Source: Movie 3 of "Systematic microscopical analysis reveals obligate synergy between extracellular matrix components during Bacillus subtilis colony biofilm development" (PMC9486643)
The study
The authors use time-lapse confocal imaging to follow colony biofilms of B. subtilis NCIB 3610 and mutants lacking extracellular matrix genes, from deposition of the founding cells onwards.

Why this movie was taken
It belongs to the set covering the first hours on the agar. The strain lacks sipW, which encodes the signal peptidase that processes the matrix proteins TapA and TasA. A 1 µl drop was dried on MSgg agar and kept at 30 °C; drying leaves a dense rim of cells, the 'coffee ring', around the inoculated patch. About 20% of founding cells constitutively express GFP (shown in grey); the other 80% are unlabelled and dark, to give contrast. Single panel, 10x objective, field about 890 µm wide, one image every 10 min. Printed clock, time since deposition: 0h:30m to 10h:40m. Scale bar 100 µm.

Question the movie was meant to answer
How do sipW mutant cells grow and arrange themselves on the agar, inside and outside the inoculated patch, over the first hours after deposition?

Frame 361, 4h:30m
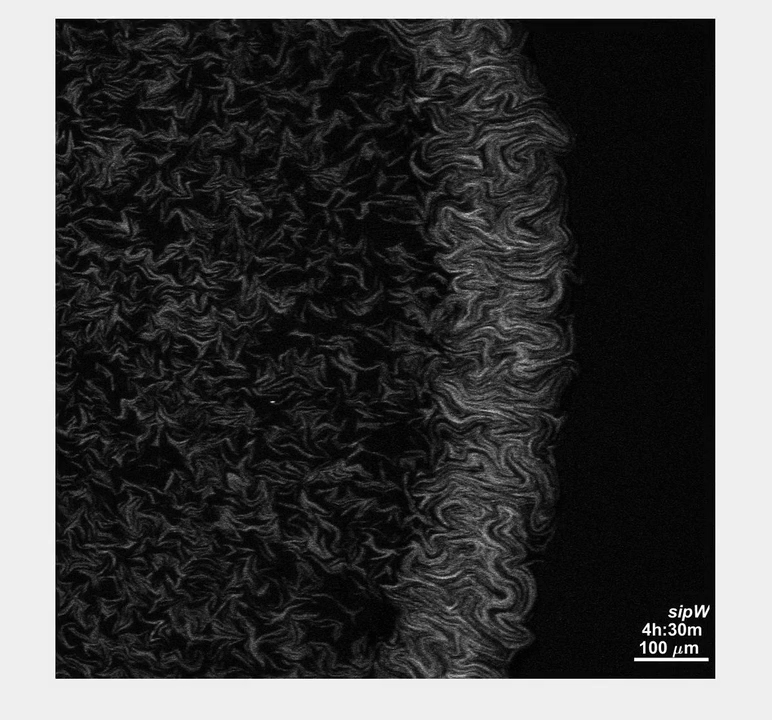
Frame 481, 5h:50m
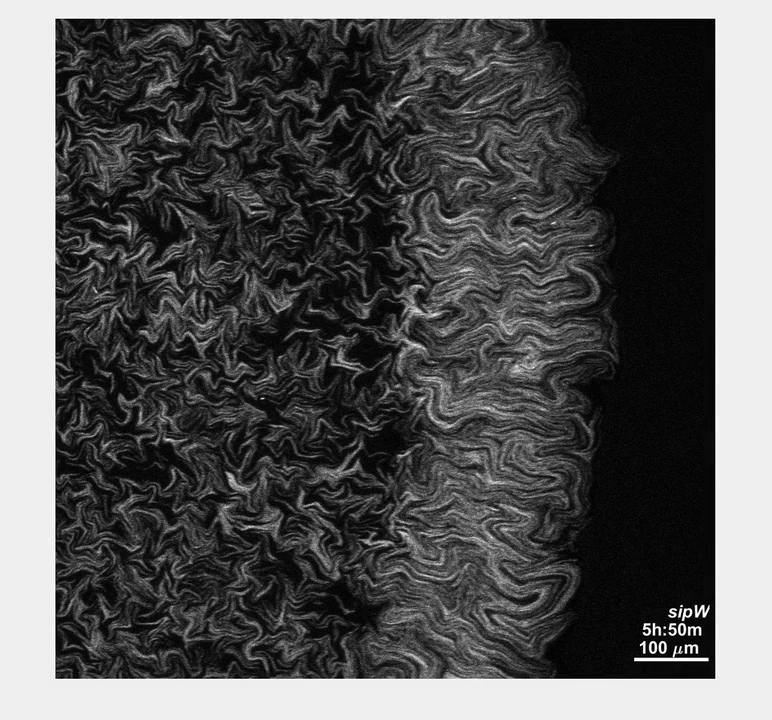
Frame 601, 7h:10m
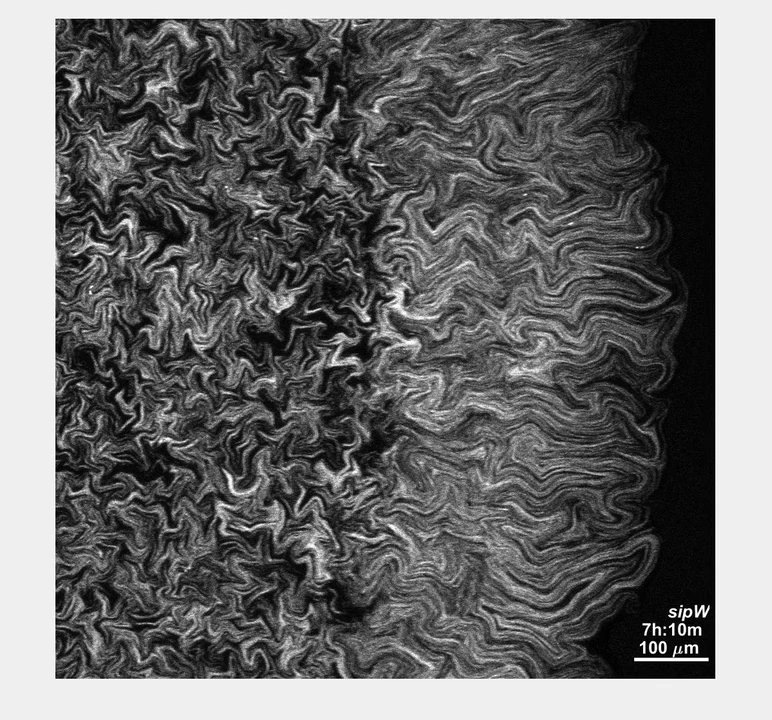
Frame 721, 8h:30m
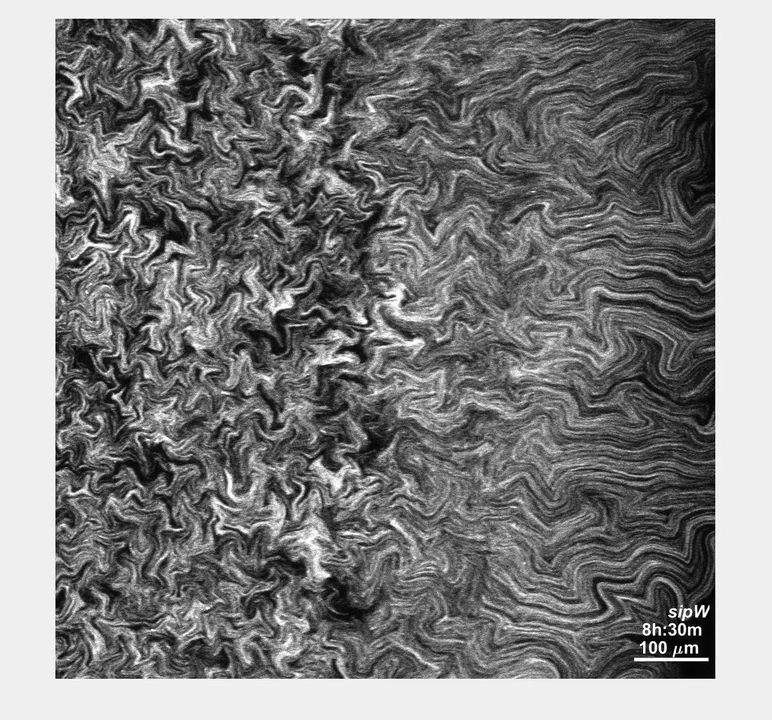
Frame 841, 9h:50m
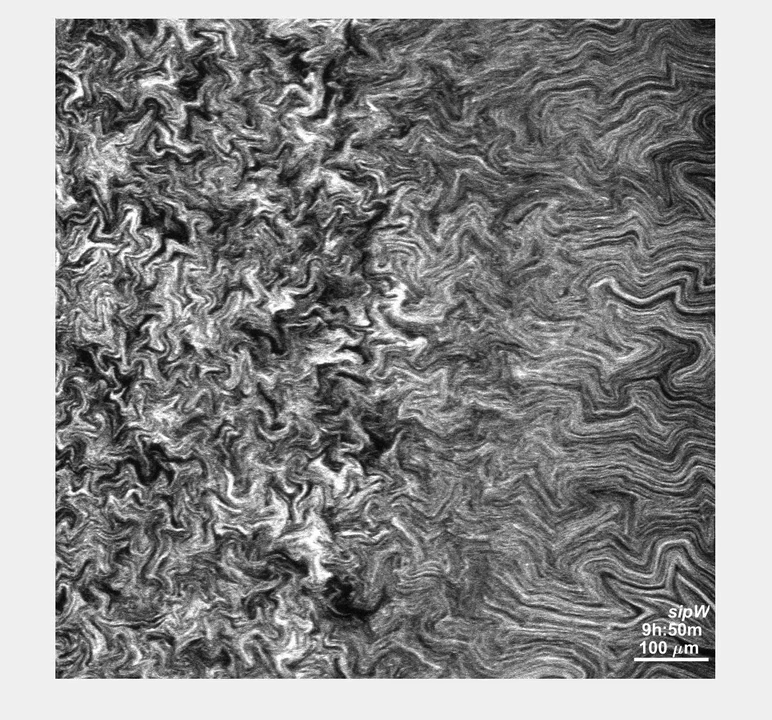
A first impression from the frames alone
A hooked loop at the front is overgrown and kept inside the rim as a misoriented knot. Seen: at about 4h0m-4h50m a bundle at the front curls to run along the edge instead of outward. By 5h20m-6h20m it lies between two advancing lobes as a tight swirl. After the lobes pass it, a knot at a continuously trackable site stays among the radial strands. It becomes a blunt oblique finger with neighbours bent sharply round its tip, still clear at 9h30m-10h40m. Inference: notch closure between lobes may trap orientation defects of the chain field (comet-like, +1/2 type) that cannot unwind because the bundles are cohesive. The biofilm interior would then record its earlier front shapes. Such defects are known sites of stress and layer formation in other aligned bacterial layers, so these could be later sites of thickening. The notes mention the notch but not the lasting knot.

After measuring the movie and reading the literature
Buried edge hook is not the later finger
A curl of bacterial chains at the edge of one growing colony was passed by its neighbours and mostly straightened out, leaving a small crosswise strip inside, while the oblique finger seen there later grew from a separate fold that was already inside the colony.

The tests that came out against the finding come first. As B. subtilis spreads from the dried rim of the drop, its cells stay in chains that buckle into loops. The first reader saw a front loop be passed by two lobes and become an oblique finger, and inferred that closing notches trap misorientation and that the interior records old front shapes.

The finger is not the hook. All 9 seeds at the finger tip trace back to a fold about 49 µm behind the front at 4h30, and none of 9 seeds from the hook reaches the tip. The finger already carried a half-integer (+1/2) charge at 4h40 and kept it in 33 of 33 images, while the hook tip's charge was gone by about 6h00. Most of the hook straightened: crosswise material fell from 38% to 17% of its area. This meets part of the reader's own refutation test.

Notches are not general traps. In sipW and wild type, and marginally in tapA tasA, near-front tissue under notches was later less misoriented. Only 3 of 26 front tips in three movies were still partly crosswise after three hours. A small count of births near the front, 5 of 12 at notches, leans slightly the other way but cannot decide.

The record is short. Orientation is remembered for about two hours; by 180-210 min it is slightly above chance in sipW and at or below it in the other two.

What is seen and stays: a hook beside a notch 41-61 µm deep, closed by 7h00, and a crosswise strip ahead of the finger at 10h00, of which 72 of 75 points trace to the hook's region. Image coherence in the strip is modest, tracking errors at the hook are a few pixels, and the images are maximum projections. The strip does not stall the finger, which moves at least as fast as its neighbours after 7h10. That rejects a suggestion in my own first draft.

What is untested: why the strip survives. Cohesion, force and depth were not measured, and no claim is made beyond this event. A similar pocket in wild type was judged by eye only.

The source paper does not describe the event in the text read or Figs 1-3 and 5-7. Yaman et al. already describe front loops as +1/2 defects and secondary buckling that drops a loop back on the edge. What is left is one well-tracked, mostly unwinding example of a known process.

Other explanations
1. The hook itself persists as the finger. For: same neighbourhood. Against: 0 of 9 and 9 of 9 seeds, coexisting +1/2 tips. About 5%.

2. Closing notches generally trap misorientation. For: this strip, and a wild-type pocket by eye. Against: near-front material under notches is later less misoriented: 0.021 vs 0.138 sipW, 0.042 vs 0.211 wild type (both below the shift null), 0.087 vs 0.179 tapA tasA (borderline). Front tips still crosswise after 180 min: 3 of 26. Near-front births of long +1/2 tracks at notches: 2/6, 2/4 and 1/2 against row fractions 0.25, 0.36 and 0.35; these lean the other way, slightly for the rival, but are too few to decide. About 7%.

3. The interior lastingly records front shapes. For: orientation memory is above null at 60 and 120 min (sipW 0.70, 0.43; wild type 0.73, 0.45) and still slightly above at 200 min in sipW (0.244 vs 0.199; 0.259 vs 0.24 at 210 min in the first run). Against: crosswise material still crosswise is 24% at 120 min and 11% at 200 min in sipW (base 11%); wild type 19% vs 13% at 180 min, memory 0.23 vs 0.236; tapA tasA 0.135 vs 0.284 at 210 min. About 10%.

4. The buried strip stalls the finger. For: they adjoin. Against: the finger is not slower than six neighbours at the same x: 0.54 vs 0.40-0.48 µm/min at 7h10-8h30 and 0.38 vs 0.23-0.29 at 8h30-10h00. Below 10%.

5. Drift, repeated frames or display artefact. Repeats were removed and structures move coherently with tissue. Below 3%.

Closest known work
Nearest: PMC6533293 (Yaman 2019), opened, passages read. Same: chaining B. subtilis; front loops act as motile +1/2 defects; secondary buckling makes a loop fall back asymmetrically on the biofilm edge; collisions leave stationary -1/2 defects. Differs: strain 168; no single front loop followed into a closing notch in the passages read. Left as new: one tracked example in a 3610 sipW mutant, and the measurement that such orientations mostly fade within about 3 h.

PMC4403855, opened by keyword. Same: bundles fold into outward-pushing edge loops; tasA loops smaller with more folds. Differs: larger scale and later; no trapped loop in the passages read.

PMC8963879, opened by keyword. Same: closing gaps reorganise orientation, giving radial order. Differs: enclosed holes, not front notches.

PMC11754464 (Myxococcus layers), abstract only.

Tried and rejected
Hook-to-finger continuity: rejected. Notch excess of later misorientation: absent or opposite in 3 of 3 strains. Notch excess among births of long-lived +1/2 tips: 5 of 12 near-front births, underpowered; 91 of 103 are interior, but the linker splits tracks (it broke the finger tip), so births are overcounted. Lasting orientation record: near null by 3-3.5 h, while 92-93% of points still return within 3 px. Finger stalled by the strip: my first draft's suggestion, rejected on speed. Generality of trapping: 3 of 26. The fine-scale defect map gives many close plus/minus pairs, so ring winding was used.

Cannot be run here: z-stacks at the strip, cohesion or force, eps mutants (not opened), and later thickening (the movie ends at 10h40).

